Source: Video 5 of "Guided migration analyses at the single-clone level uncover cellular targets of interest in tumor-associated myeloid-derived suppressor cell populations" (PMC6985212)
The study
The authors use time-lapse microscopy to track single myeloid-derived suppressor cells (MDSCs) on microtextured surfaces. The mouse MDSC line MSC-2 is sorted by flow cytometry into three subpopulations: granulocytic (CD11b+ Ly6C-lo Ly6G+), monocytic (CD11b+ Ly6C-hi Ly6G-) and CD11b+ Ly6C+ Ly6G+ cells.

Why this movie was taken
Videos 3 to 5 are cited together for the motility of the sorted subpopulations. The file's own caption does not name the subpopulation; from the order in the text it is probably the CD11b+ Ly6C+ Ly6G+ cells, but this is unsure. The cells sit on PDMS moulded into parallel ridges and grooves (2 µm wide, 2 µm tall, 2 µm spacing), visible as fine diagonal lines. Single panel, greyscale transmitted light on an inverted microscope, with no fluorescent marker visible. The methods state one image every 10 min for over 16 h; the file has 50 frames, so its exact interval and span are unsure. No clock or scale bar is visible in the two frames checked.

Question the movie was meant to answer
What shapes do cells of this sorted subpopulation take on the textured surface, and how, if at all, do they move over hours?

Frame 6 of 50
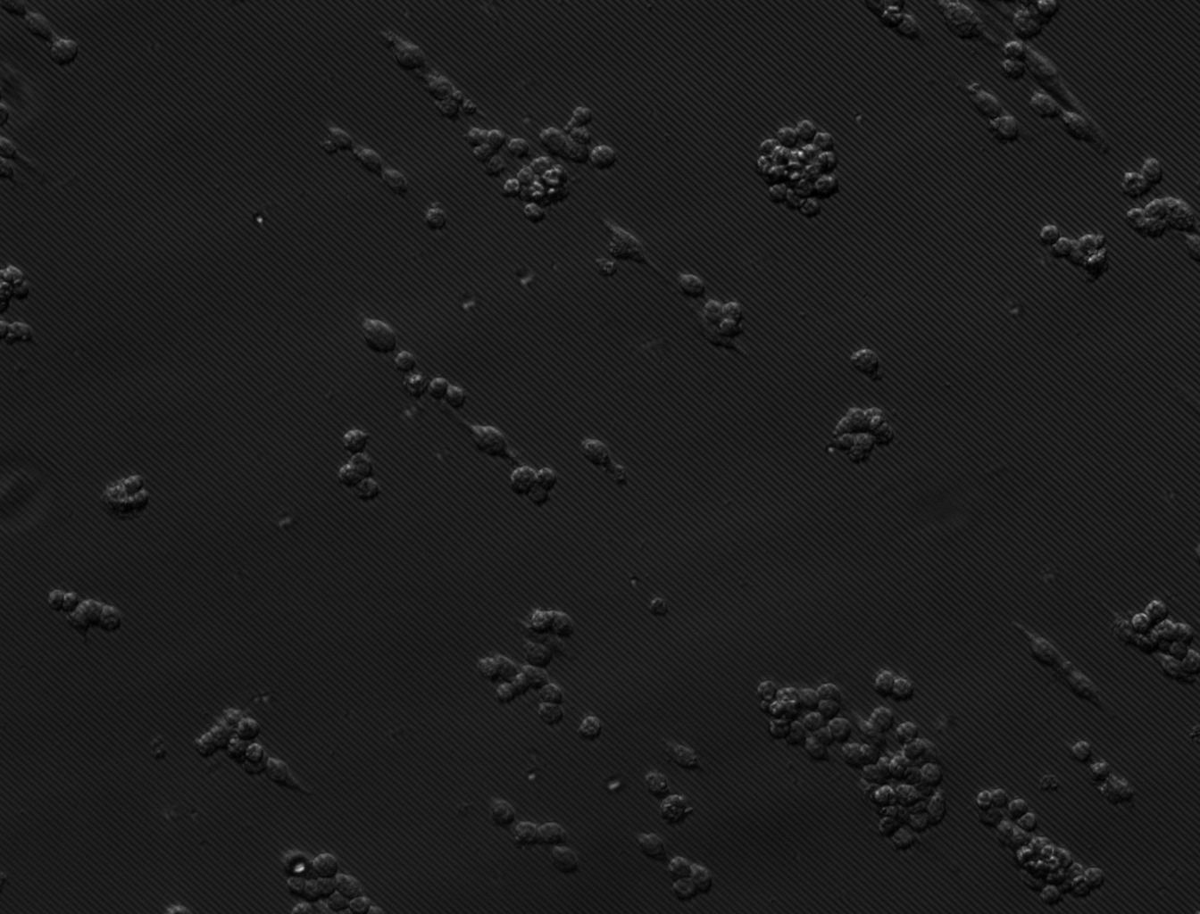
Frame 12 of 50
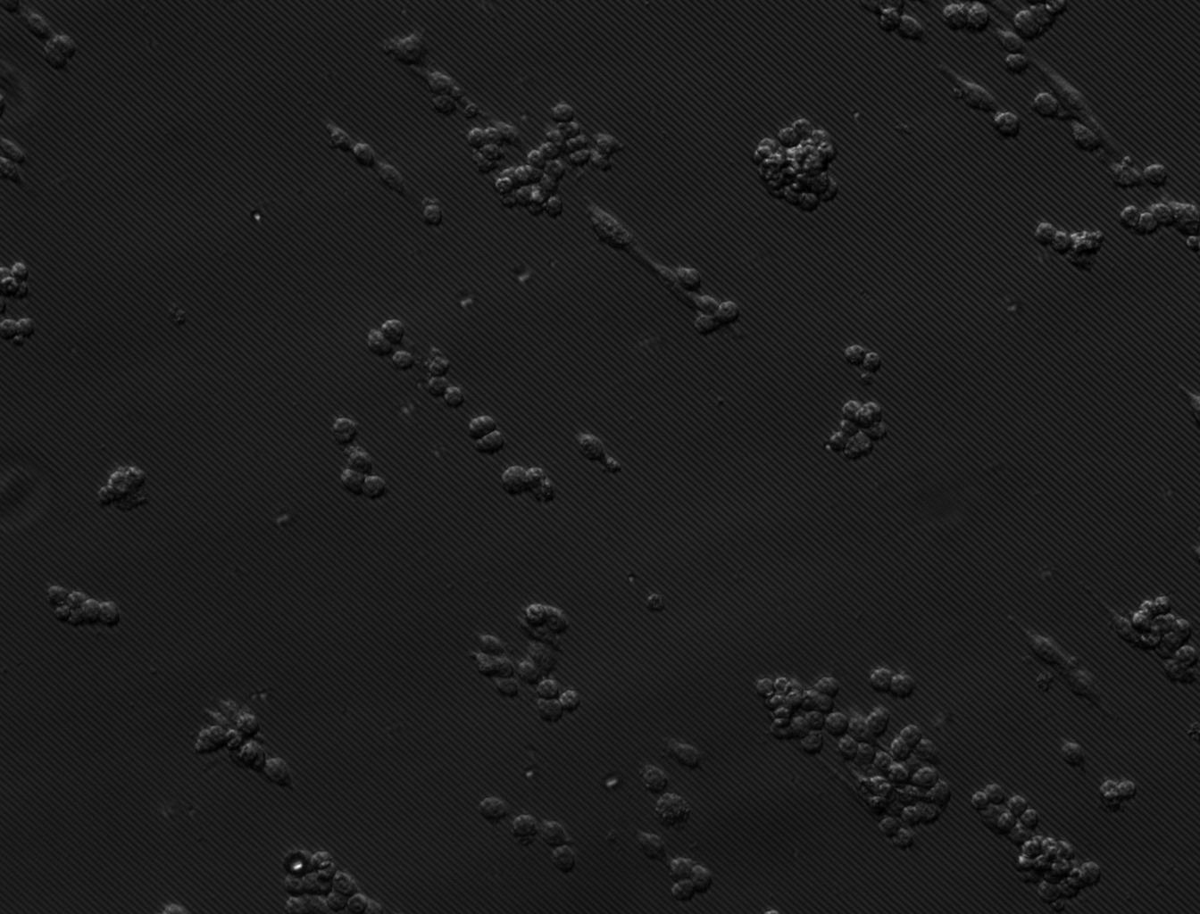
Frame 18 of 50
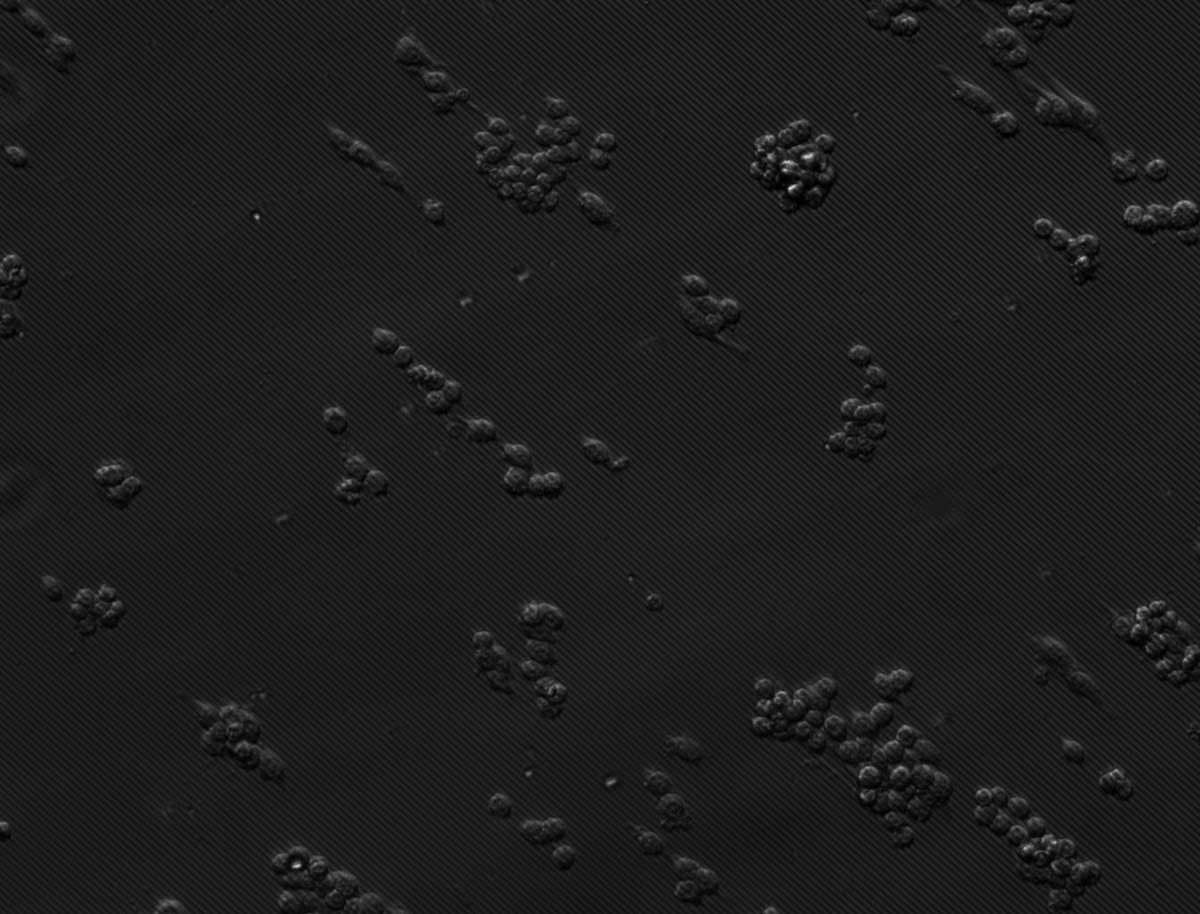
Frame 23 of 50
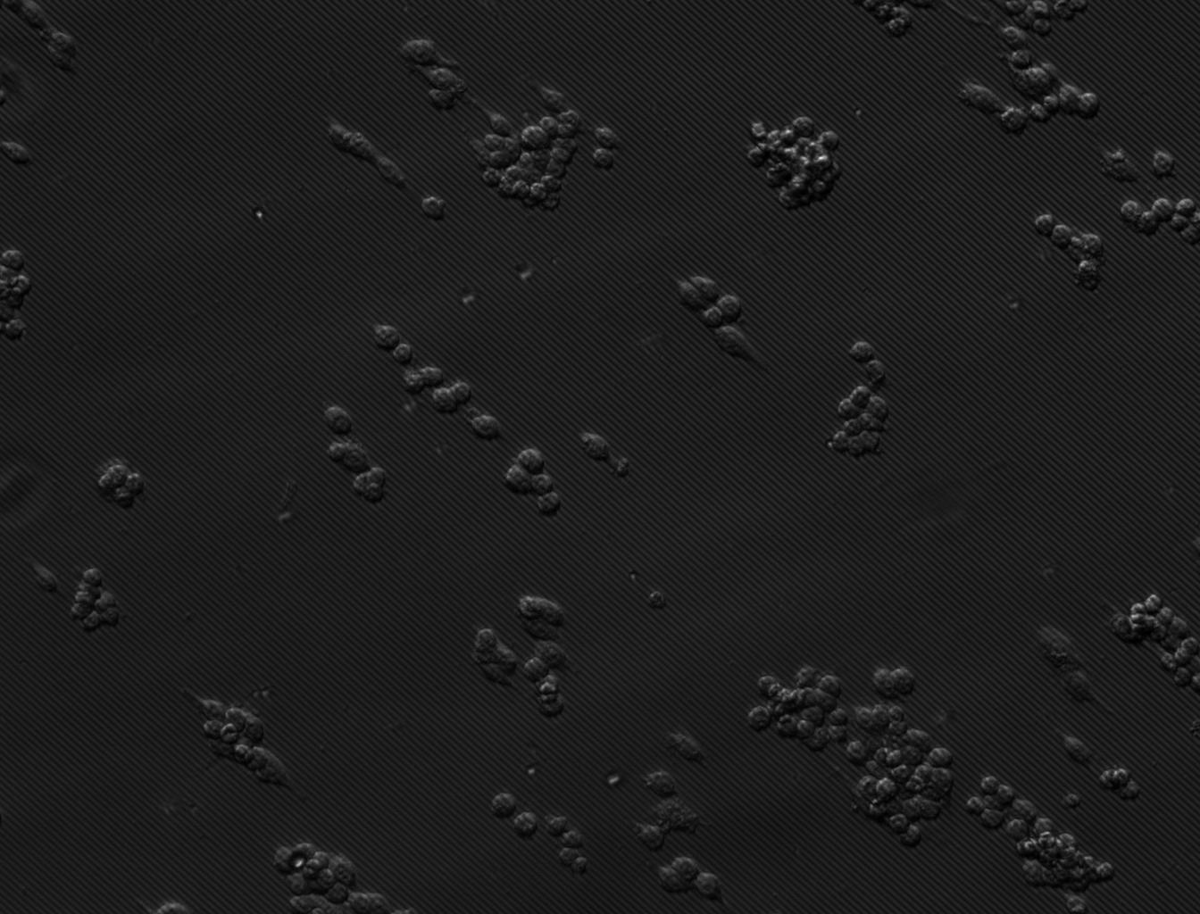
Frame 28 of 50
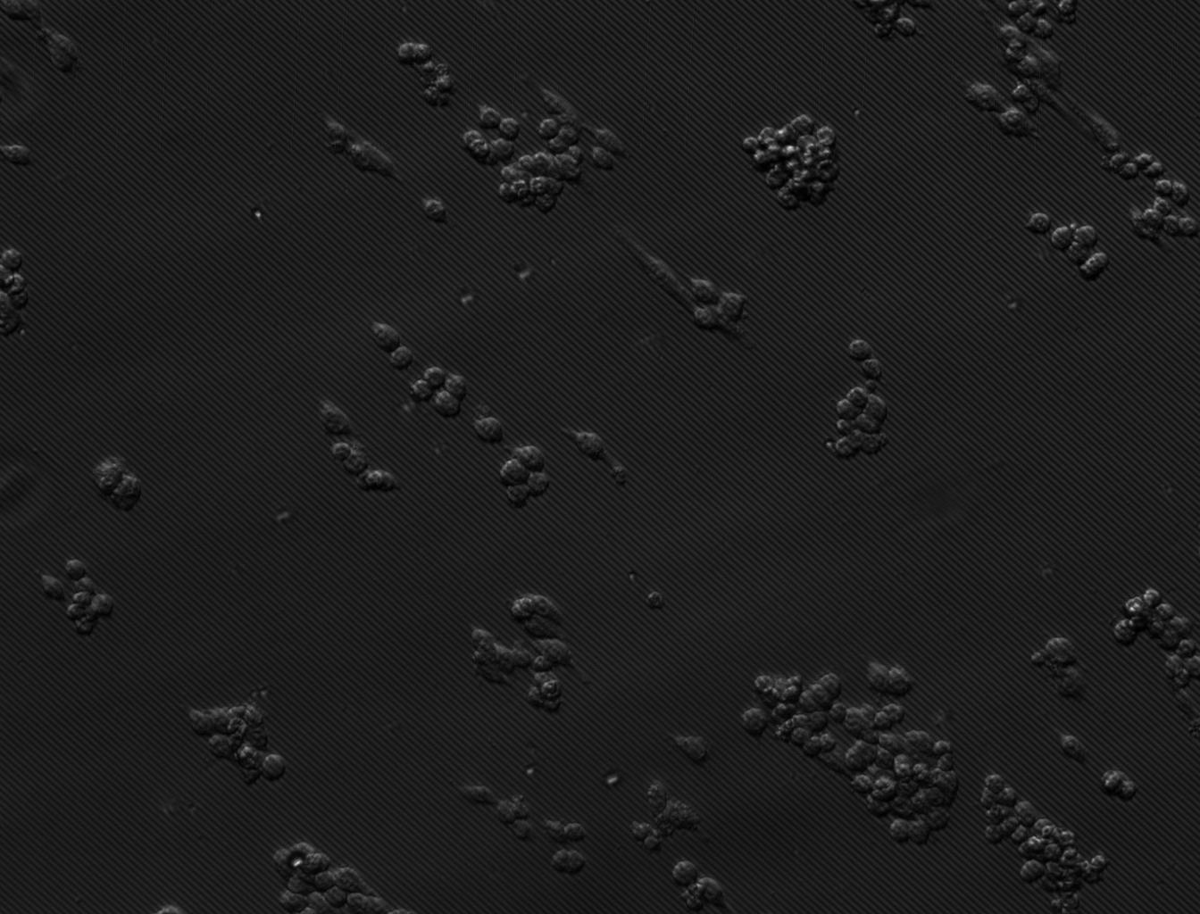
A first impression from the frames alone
Two small crawlers, many frames apart, appear to take nearly the same oblique path to the same spindle pair and stop there. Seen: a small irregular body lies beside the lower-right cluster at frames 5-6, crosses open ridges obliquely through frame 8, and is against the flank of the spindle pair by frame 9. It then stays there with almost no displacement to about frame 16. At frames 22-24 a second small, fainter body appears beside the same lower-right cluster and moves the same way, and by frame 26 a small body again sits at the flank of that pair, where it stays to about frame 30. The notes follow the first crawler as a steady mover but report neither its arrest nor a second arrival. Two similar routes to one target, both across the ridge axis and both ending on contact, are hard to explain by contact guidance and suggest attraction or capture. Known: leukocytes can crawl up attractant gradients and can relay signals to one another. Inference: the spindle pair, or something it releases, may attract and hold small motile cells. Two events could still be chance, and the second track is faint with a gap at frame 25 on the sheet.

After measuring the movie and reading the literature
Loose bodies move one way, then stick
Two small bodies really did follow almost the same path to one pair of cells and stop there, but loose bodies elsewhere in the field move the same way and two of them stop at a different cell, so drift followed by sticking fits better than attraction, although drift was barely measurable beside that pair.

Tests that came out against, or could not be run, come first. Drift could barely be measured beside the spindle pair: a local search found one independent moving body, which went the same general way, and the other drifters in the same frames were more than 500 px away. The two bodies move at about a third of the drifters' speed (medians 28 and 40 against 94.5 px per frame). Their step-by-step heading follows the field only weakly (r=0.35, p=0.11). Flow, cell death and chemical gradients were not tested.

The observation itself is sound. Two of two small bodies leave the region of the lower-right cluster, cross the ridges obliquely and stop at the same pair of spindle cells. The second is present in every frame from 20 to 26, including frame 25, and is not fainter than the first. Net headings are 109 and 110 degrees, and six of seven lane gaps are 15 px or less. The first is still at sampled frames 9 to 16 and merges with the upper cell at frame 19; the second stays at the flank to frame 30.

The claim that this needs attraction is not supported. In the main movie 15 of 15 linked chains, about 13 bodies and several of them faint, head between 73 and 136 degrees; shuffled frames gave 0.68 chains on average. Both bodies share that heading without being part of the count. On the left, a looser detector gave 16 of 19 chains in the same upward sector. Adherent cells and fixed specks do not move with them. Two more bodies stop at a different spindle at frames 3-7, so the original pair is not special. About two thirds of random paths of this length and heading would touch a cell, and no third body was seen to reach the pair later. One-way motion appears in one of two other movies measured: Video 4, rightward, but not Video 3.

I hold drift or rolling followed by sticking at about 70%, crawling with a shared bias at 17% and attraction at 8%. What is seen is a shared heading and arrest on contact, four bodies at two sites. The cause of the motion and any uptake are inferred.

The source text passages read, all three figures and the supplement text do not mention drifting bodies or capture. The nearest paper opened, PMC9221529, concerns active MDSC invasion under imposed flow. What remains is a caution: loose bodies here could be mistaken for fast cross-ridge cells. Whether any entered the published tracks cannot be told.

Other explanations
(1) Active crawling with a shared bias (gradient or flow sensing): about 17%. For: slower speed, nearly straight oblique paths, no life/death marker. Against: same heading as far faster, debris-like bodies; no clear protrusions seen.
(2) Attraction by the spindle pair: about 8%. For: 2 arrivals in one lane, both stopping; local drift evidence is thin. Against: the one independent local mover, starting near the same place, heads the same general way but passes to the right of the lane; bodies far away share the heading; another spindle also catches 2 bodies; no third arrival. A gradient was never tested.
(3) Stage drift or registration error: about 1%. Shifts stay within about 10 px in texture registration against more than 200 px of travel.
(4) Body at frame 26 is a bleb of the pair: about 1%. It is seen approaching in every frame 20-26.
(5) Contact guidance: about 3%. Travel is oblique to the ridges.

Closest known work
Nearest opened: PMC9221529 (opened, passages): interstitial flow promotes MDSC invasion in 3D gels. Same: MDSCs and flow. Differs: flow is imposed and cells actively invade; no passive drift or sticking. Left as new: only that this particular movie contains one-way loose bodies, a caution for tracking and not a biological finding.
PMC6985212 (opened): source paper; same movie, guided migration only.
PMC3118187 (opened, passages): says its small sealed chemotaxis channels have no convection or flow without external pressure; background only.
Search listing only, not opened: PMC9576560 (LTB4 neutrophil swarming to fungi; resembles the attraction reading), PMC10602121 (swarms containing MDSCs in vivo), PMC5758551 (monocytic MDSCs are phagocytes of pathogens), PMC8093429 (efferocytosis review), PMC8700135 (sampling scale in immune-cell migration assays).

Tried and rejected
Phase correlation on raw frames was jumpy because of the grating; texture maps were used instead. A strict detector gave 5 three-frame chains, all upward; a looser one gave 15. Raw detection pairs include false pairs, so chains were compared with shuffled frames. Against my reading: heading covariation not significant, speed mismatch, only 1 local drifter, no one-way direction in Video 3. Not run: measured flow, live/dead marker, receptor block; these cannot be done from the file.

